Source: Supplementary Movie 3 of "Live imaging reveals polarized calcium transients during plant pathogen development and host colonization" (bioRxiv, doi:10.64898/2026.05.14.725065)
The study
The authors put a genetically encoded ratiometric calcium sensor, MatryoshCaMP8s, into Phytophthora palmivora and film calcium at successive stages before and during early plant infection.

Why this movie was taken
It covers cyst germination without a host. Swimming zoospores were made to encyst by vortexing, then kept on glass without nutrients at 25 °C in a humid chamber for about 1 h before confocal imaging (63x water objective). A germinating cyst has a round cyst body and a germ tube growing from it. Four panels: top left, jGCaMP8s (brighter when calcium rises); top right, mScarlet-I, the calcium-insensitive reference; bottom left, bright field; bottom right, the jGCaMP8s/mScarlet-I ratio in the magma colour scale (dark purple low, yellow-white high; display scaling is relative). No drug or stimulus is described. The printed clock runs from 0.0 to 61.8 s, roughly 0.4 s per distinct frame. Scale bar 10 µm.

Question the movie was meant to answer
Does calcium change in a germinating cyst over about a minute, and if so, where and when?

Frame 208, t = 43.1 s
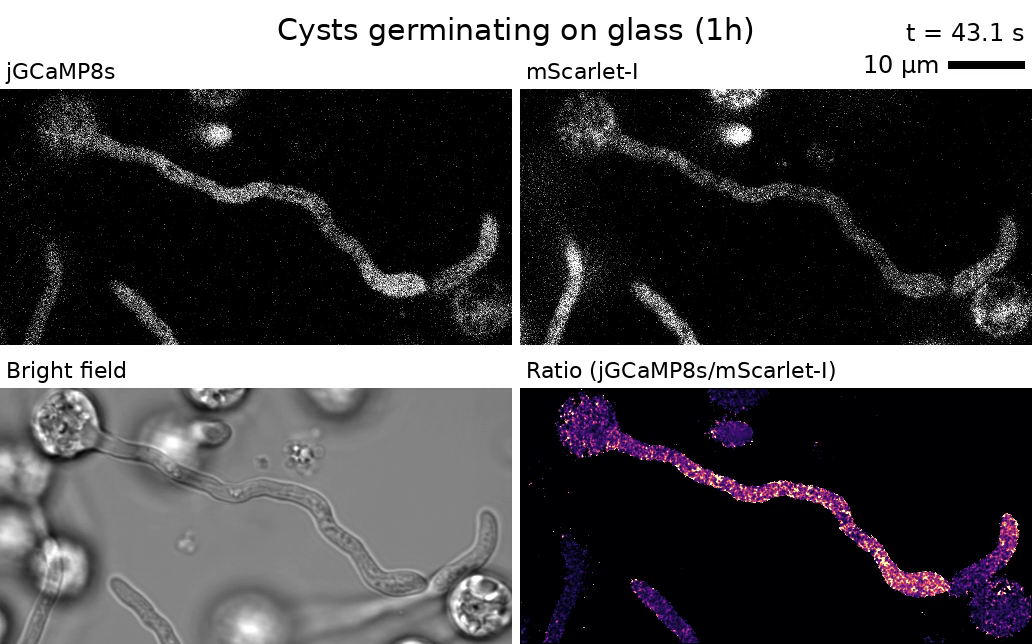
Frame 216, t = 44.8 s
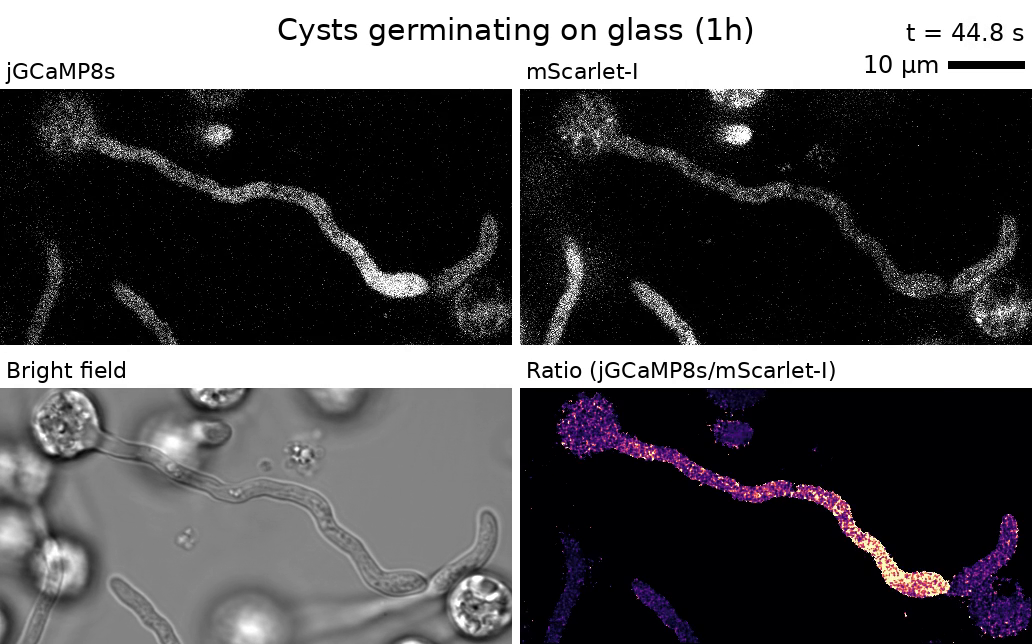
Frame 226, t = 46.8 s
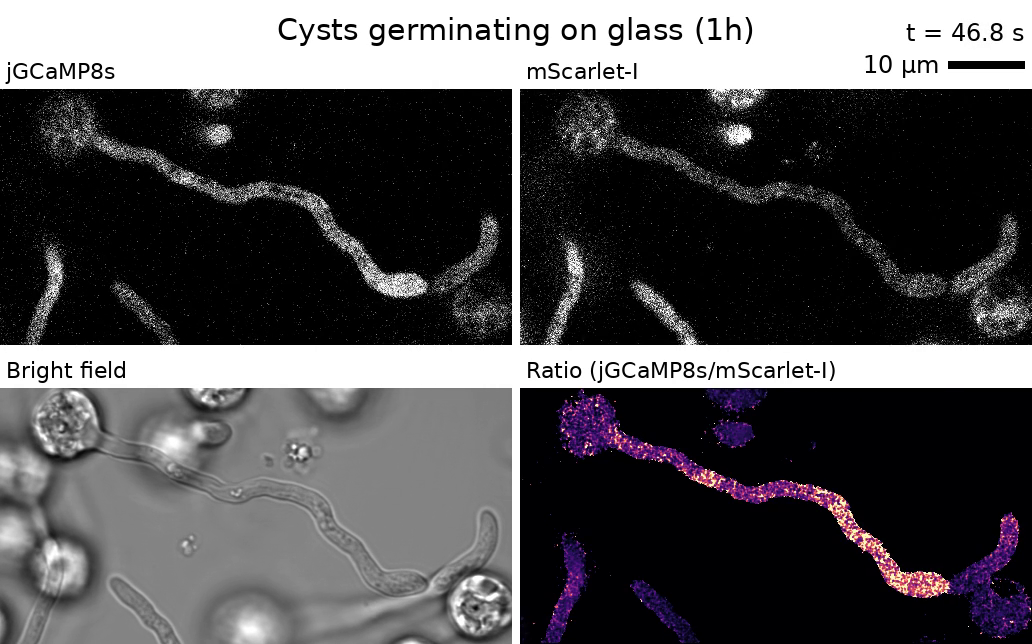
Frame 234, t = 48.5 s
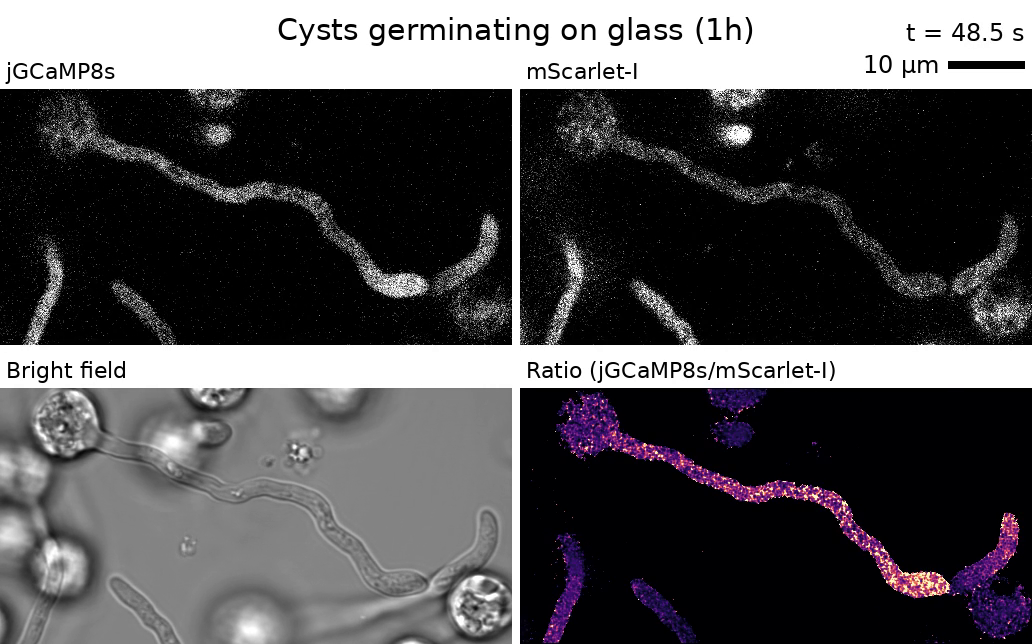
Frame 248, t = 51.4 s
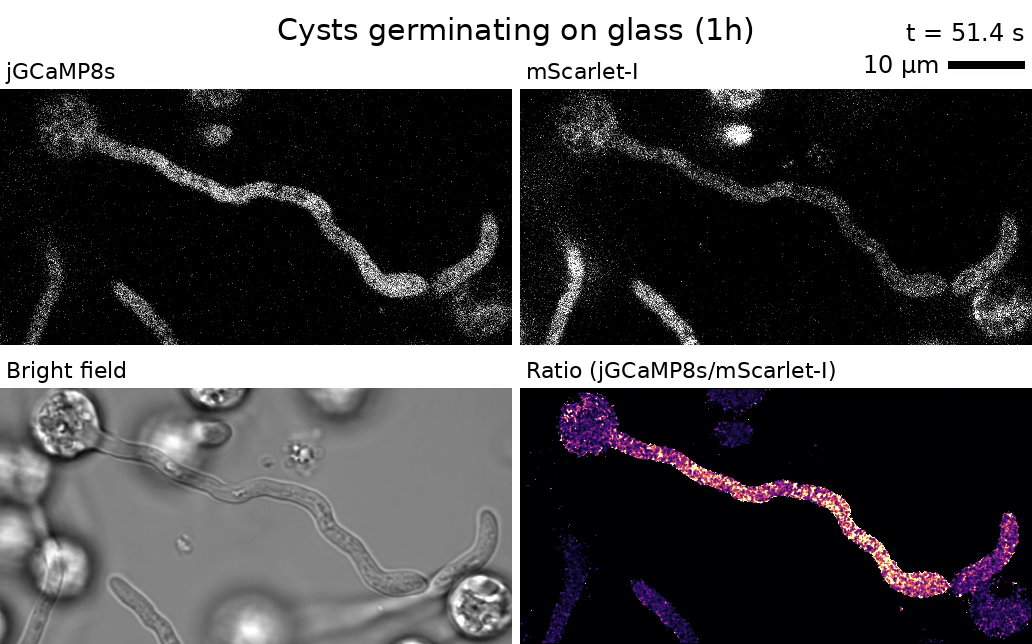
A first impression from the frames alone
Isolated proximal burst spreads both ways while the apical wave is stalled farther along. Seen: at 46.8 s a segment about 5 µm long jumps, separated by lower-calcium tube from the raised distal zone. By 47.3-47.7 s the rise covers at least 15 µm in both directions. The same stretch rose near 42.7 s and again near 50.2 s. Inference: old tube far behind the growing tip has its own excitable site, so the signal is not simply a tip-growth signal. A site that fires about every 4 s may mark an organelle, a store contact or a future branch point.

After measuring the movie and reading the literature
Calcium bursts start far behind the tip
In one germinating cyst of a water-mould plant pathogen, a spot on the older part of the germ tube, more than 30 µm behind the tip, started three calcium bursts within eight seconds, and one of them spread both ways while the wave from the tip had stopped farther along.

A Phytophthora palmivora cyst germinating on glass sends calcium waves backward from its swollen tip. Is the burst near the cyst at 46.8 s just that wave arriving? In this one germling, no.

I straightened the tube and used the green calcium channel itself, because red bleaching inflates the ratio. The tip wave of 44.0 s goes no nearer than 30 µm to the cyst centre. At 46.9 s a patch 4 µm wide, 16 µm from the cyst centre, doubles in brightness while the tube between is below its baseline. One frame later the rise covers 6.6-26 µm; within about another second it is over. Red does not change, the cell does not move, the signal stays inside the tube.

A detector run on the whole tube finds four proximal events, and three of the four begin at the same place within about 1.5 µm, at 42.7, 46.9 and 49.8 s; the red channel gives none. Only one of the three spreads clearly both ways. There is no 4 s rhythm, and the site is silent before 42 s and after 52.5 s. A separate off-tip burst at 18.2 s, with the tip flat, shows that off-tip starts are not only a late effect.

Several results limit the reading. All proximal events come late, when red has lost nearly half its signal, so light stress may contribute. The largest burst coincides with a rise in a neighbouring germling, and that correlation beat every circular shift tried; it seems to rest on one coincidence, but a shared disturbance is not excluded. Site and tip show no detectable coupling (p 0.49). A refractile body lies beside the site and a dark body drifts through it, but the origin stays as that body moves on. No marker, drug, low-light control or second germling exists, so cause, organelle and branch-point ideas are untested. Regenerative spread is inferred, since it fits in one frame.

The source paper plots the peaks in Fig. 7, ROIs IX-XII, without comment, and describes propagation from tip to cyst. For these peaks the movie does not support that, and its 3 µm/s example appears to join two events.

Fungi do this: Aspergillus fumigatus germlings under calcium stress have subapical foci with bidirectional waves. Searches listed no oomycete case. What is left as new is the organism, no described stimulus, three starts at one place and the stopped tip wave, in one tube of one movie; the other two movies have no germ tubes. A real event, a new case of a known kind, of moderate interest because it corrects a tip-only reading.

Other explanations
1) Tip wave crossing unseen: 0.05. The 20-27 µm stretch is in focus and low at 46.0-46.9 s, and the focus leads its tipward neighbours.
2) Focus, bleaching, ratio scaling or bleed-through: 0.02. Green alone shows it; red detector 0 events; no shift or widening.
3) Light stress: open, 0.35 as contributor. For: tube red fell 46%, 4 of 4 proximal events come after 42 s. Against as sole cause: off-tip burst at 18.2 s, and the site is silent after 52.5 s. No dose test possible.
4) Passing vacuole or contact as trigger: open, 0.25. An excluded body moves from px 126 to 138 at 33-43 s and reaches about 146 by 50 s while the origin stays at 125-130; an out-of-focus germling overlies px 60-110 in projection.
5) Shared trigger with the lower-left germling: counts against full independence. Its rise at 46.9-47.3 s matches the big burst and the lagged correlation exceeds every circular shift tried (r 0.40, p below 1/126). It appears to rest on that one coincidence (inference): its peaks at 24 and 30.5 s have no burst at the site. A common disturbance is not excluded, 0.15.
6) Chance clustering during a temporarily excitable period: open, 0.4; few events, post hoc.

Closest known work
Nearest: PMC7617832 (opened at passages), GCaMP in Aspergillus fumigatus germlings under 200 mM calcium: foci in subapical regions, waves along germ tubes, 'Bidirectional [Ca2+]c waves were common when they originated from localised subapical foci', mean 4.1 µm/s, no repetitive pattern along hyphae. Same: off-tip focus and two-way spread. Left as new: an oomycete, no imposed stimulus described, a calcium-insensitive reference, 3 starts at one place, and a tip wave present but stopped farther along.
PMC9991499 (opened at passages): Aspergillus nidulans, local mid-hypha signals after cutting or chemical stress; the same hyphae rarely blinked repeatedly after cutting.
PMC6775453 (not opened, listing only): P. palmivora nuclear movement, no calcium.
Eight searches listed no oomycete case; they match titles and abstracts only.

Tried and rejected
A 4 s rhythm: uneven gaps, then silence. A faster class of wave: tip waves have similar pace. The moving dark body as a carried source: it moves on, the origin stays; its automatic tracking jumped to another minimum in many later frames, so only 33-46 s and the kymograph are used. Coupling to tip waves: not found. Full independence of the neighbouring germling: not shown, correlation went against it. All distal events as tip-first: only 3 of 6 large distal events (5.0, 25.7, 44.0 s) clearly start at the tip end; 18.2 s is clearly off-tip, and 29.9 and 51.8 s give mid-tube origins (px 311-319), less certain because the tip may still be raised. Branch point: no bulge, no later time.

